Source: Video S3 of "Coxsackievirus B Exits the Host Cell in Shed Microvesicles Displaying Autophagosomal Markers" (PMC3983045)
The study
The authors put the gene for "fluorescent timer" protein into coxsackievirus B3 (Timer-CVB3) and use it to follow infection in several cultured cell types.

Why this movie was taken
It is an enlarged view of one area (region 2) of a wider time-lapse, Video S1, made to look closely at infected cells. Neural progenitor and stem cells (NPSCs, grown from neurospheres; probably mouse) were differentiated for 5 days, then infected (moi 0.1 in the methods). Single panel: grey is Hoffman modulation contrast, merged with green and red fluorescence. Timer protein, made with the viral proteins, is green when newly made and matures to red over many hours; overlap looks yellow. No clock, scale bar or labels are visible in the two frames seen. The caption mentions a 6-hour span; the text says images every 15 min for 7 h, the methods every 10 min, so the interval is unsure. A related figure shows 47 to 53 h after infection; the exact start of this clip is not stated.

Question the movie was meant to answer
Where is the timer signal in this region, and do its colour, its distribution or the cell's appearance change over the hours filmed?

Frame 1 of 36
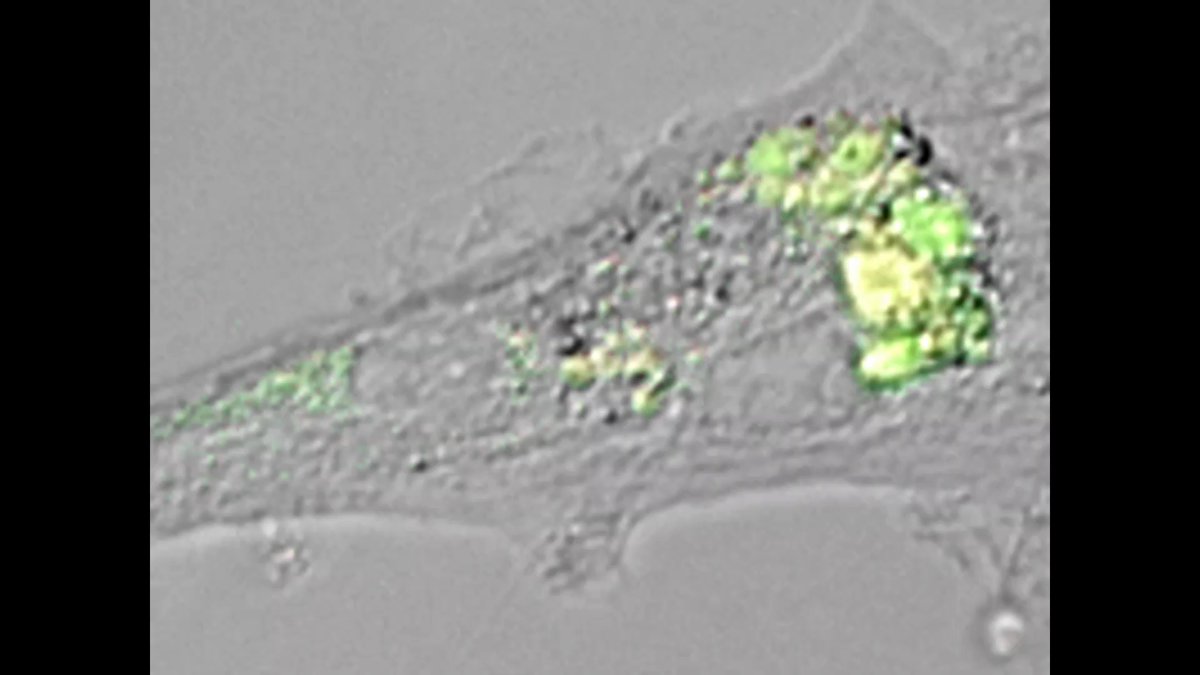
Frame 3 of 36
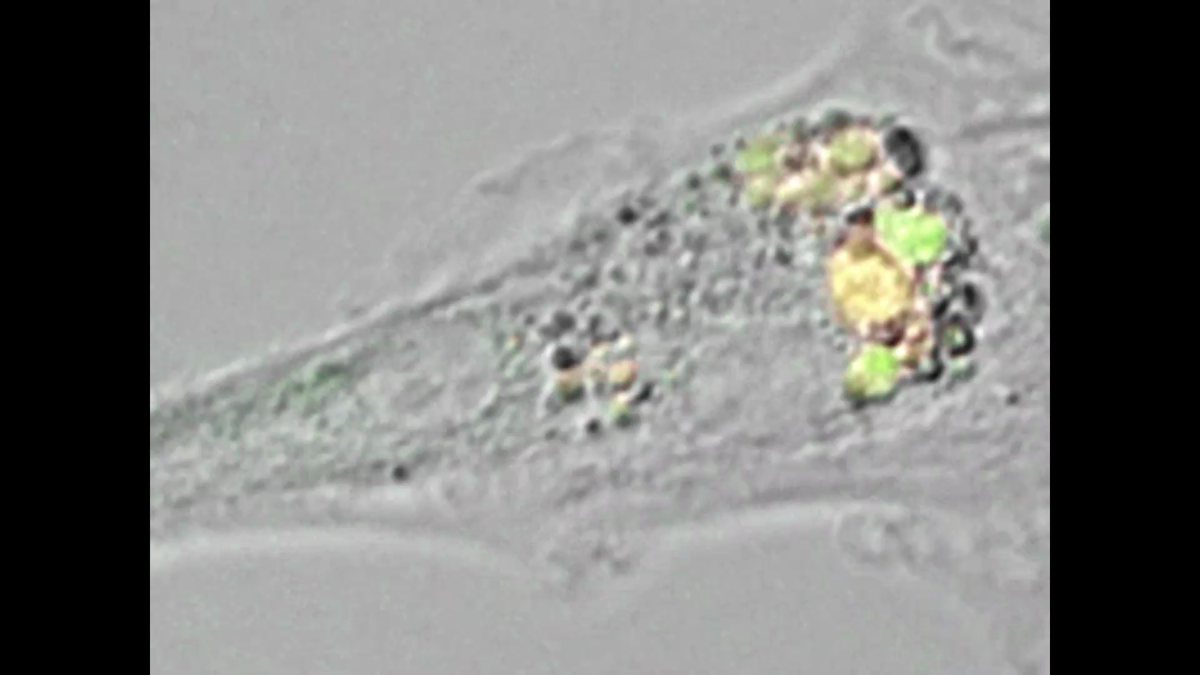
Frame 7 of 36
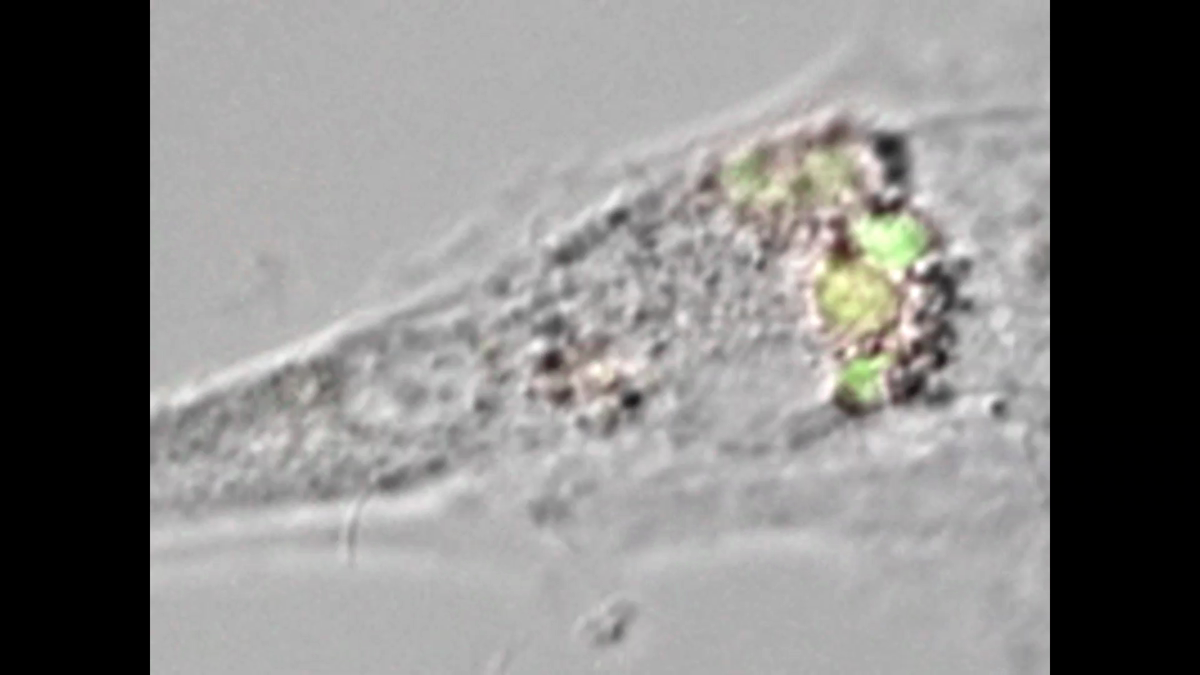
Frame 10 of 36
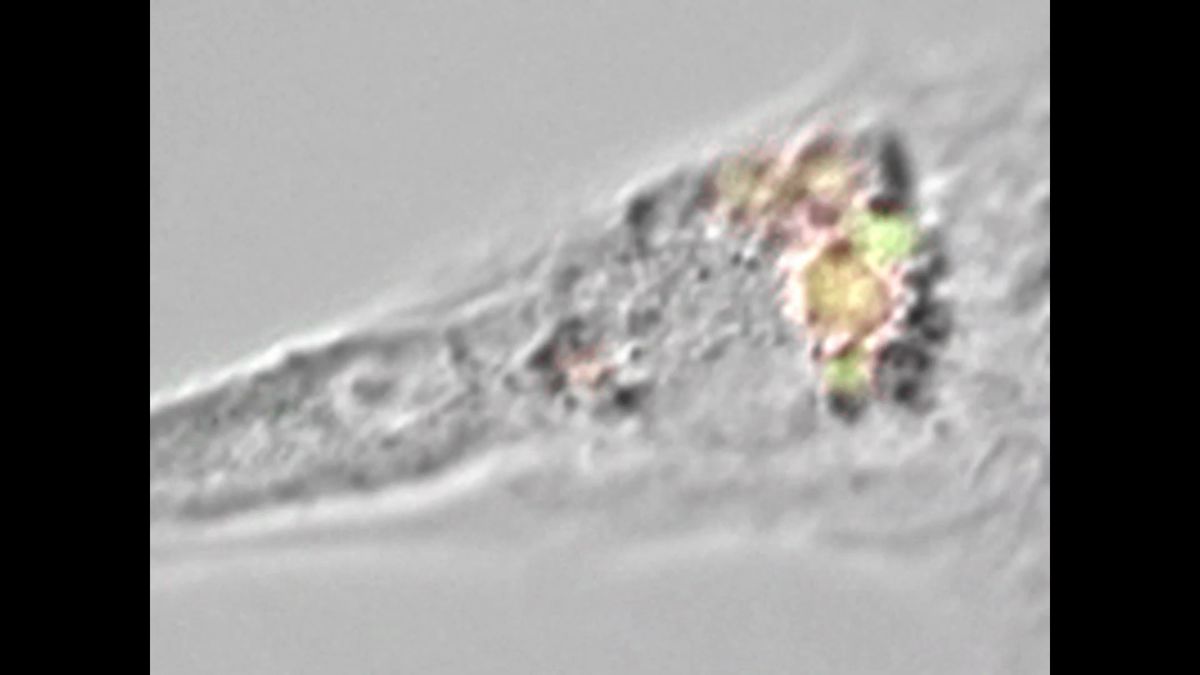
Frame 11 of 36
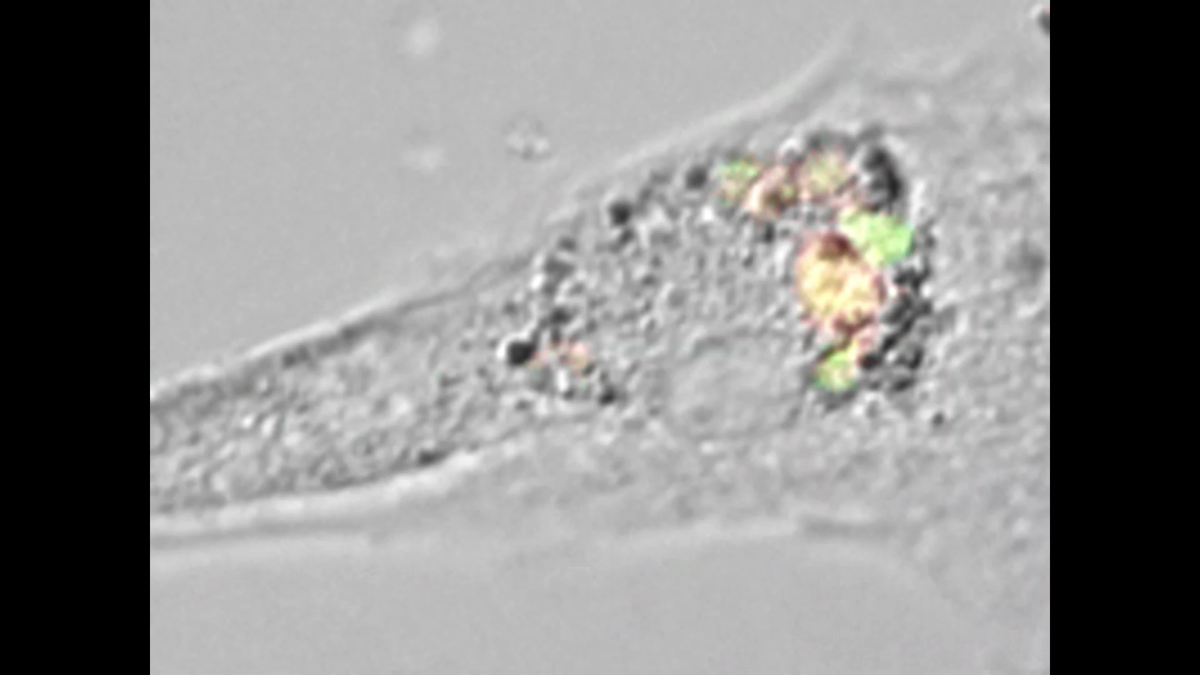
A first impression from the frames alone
Touching viral-protein stores diverge in age instead of ageing together. In frame 1 the upper group and the flanking body both show strong new timer. By about frames 5-7 the upper group is dull and mixed-age, and by frames 13-15 largely matured. The flanking body still holds mainly new timer in frame 19, and in frames 33-36 it keeps more than the main mass. Exposure or gain acts on all bodies in a frame at once, so it cannot easily produce this difference, although depth or clipping could. Inference: the stores differ in supply, turnover or internal chemistry. One may still receive new viral protein or be protected from degradation, while the others are closed or degrading. This is stronger than saying they do not mix, because their histories differ after a similar start.

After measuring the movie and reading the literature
Neighbouring viral-protein bodies lose green unequally
In one infected cell, touching clumps of a colour-changing viral reporter lose their green signal by different amounts, but they did not start equal and most of the split opens in the first few frames while green drops across the whole field, so different protein age is not shown; the authors already report out-of-step colour change.

The tests that would settle this cannot be run: there are no raw channels, bleaching control, z-stacks or second culture. What follows is five bodies in one cell, with seven more in two crops of the same field.

Infected neural progenitor cells packed a timer reporter into touching bodies. The first reader saw an upper group and a flanking body begin alike and part, one ageing and the other staying new.

Unequal green loss is there. With clipped pixels removed, bodies kept 30-48% of their green from frames 1-3 to 19-24: upper 40% and 30%, lower 31%, flank 47%, large 48%. The flank-to-upper-right gap widened from 0.29 to about 1.2 doublings. The lower body began above the large one and fell below it from frame 8, which a shared brightness or contrast change cannot do.

That evidence is thin. One pair of ten reverses clearly, and none of nine in Videos S2 and S4. The flank and upper group never reverse; they began unequal, and the flank was heavily clipped, especially in frame 2. Most of the split opened by frames 5-7, when green fell steeply across every crop. The apparent maturation at frames 13-15 is partly a field-wide dip that rebounds at frame 16. At the end the flank held no more green than the main mass, only less red. Exposure acting on all bodies does not protect the comparison, because clipping and black level change the hue of dim bodies most.

Red gives a mixed answer. Over the whole span it falls in five of five bodies and rises in one of twelve over three movies. After frames 5-7 it rises in six of twelve, including both upper bodies and the large one but not the flank. That is what maturation would look like, although it starts from a low in displayed red seen in other crops.

I favour bodies with different starting content losing green under a field-wide decline, exaggerated by the merge (0.55, inferred). Asynchronous maturation (0.2) and separate supply or protection (0.15) remain open. The cause is untested.

The authors state that organelles changed colour asynchronously and ascribe it to ongoing translation and compartmentalisation; Figures 7 and 8 show mixed colours. Age-segregated vesicles are known from secretory cells. The finding is the paper's own claim; what is added is per-body numbers and a caution that they show unequal green loss, not proven unequal ageing.

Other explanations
1. Different supply, turnover or protection (the reader's idea), about 0.15. For: one clear order reversal; unequal retention, 30-48%. Against: the flank also loses half its green, no sign of net refilling; flank and large body, which differ most in hue, retain alike (47% and 48%). Needs pulse-chase or selective bleaching.
2. Asynchronous green-to-red maturation (authors' reading), about 0.2. For: Timer chemistry; red rise after frames 5-7 in 3 of 5 bodies here and 6 of 12 overall. Against: over the whole span red rises in 1 of 12; the later rise starts from a field-wide red low. Needs raw channels and a bleaching control.
3. Display only (clipping plus black level), about 0.1. For: frame 13-16 dip and rebound; flank red 36 to 7 from frame 24 to 25. Against: lower/large reversal.
4. Focus or depth, contributor. Frames 6-10 look softer; at 10-12 the flank rises 63 to 78 while upper bodies stay at 24-31. No z-stacks.
5. Local oxygen, pH or aggregation: untested.

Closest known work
PMC3983045 (source, opened in passages) is nearest: same recording, same claim of asynchronous colour. Left as new: only per-body numbers and the caution that unequal green loss is not shown to be unequal age.
PMC3485036 (opened in passages): old and new insulin in distinct granules; cites Duncan 2003, where a DsRed-E5 timer showed vesicles segregated by age. Same principle; no virus, no diverging neighbours.
PMC4725730 (opened in passages): Timer influenza, cell and tissue level.
PMC4935779 (opened in passages): live CVB3 replication organelles with split-GFP 3A; no protein age.
PMC8291646 (opened in passages): Timer chemistry; names oxygen and expression level as confounders for a derivative.
PMC6561026, PMC7600424, PMC13288934: search abstracts only.

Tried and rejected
- A single gain/offset as the full cause here: one clear order reversal that survives clipping removal, and affine residuals. Not rejected for S2 and S4, where no pair reverses.
- Clipping as the full cause: unclipped means give the same trends.
- Defocus as the full cause: upper green does not recover at frames 11-12.
- Early green haze as the full cause: ring-subtracted upper bodies still fall from 70-81 to about 30 (frame-1 rings include neighbours, so weak).
- Net refilling of the flank: its green falls.
- My first statement that red rises in no body: withdrawn. It holds over the whole span for 5 of 5 here, not for the stretch after frames 5-7, nor for one S4 body.
- My first statement that upper-right and large start equal: true in frame 1 only (84 vs 86); already 72 vs 94 unclipped in frame 2.

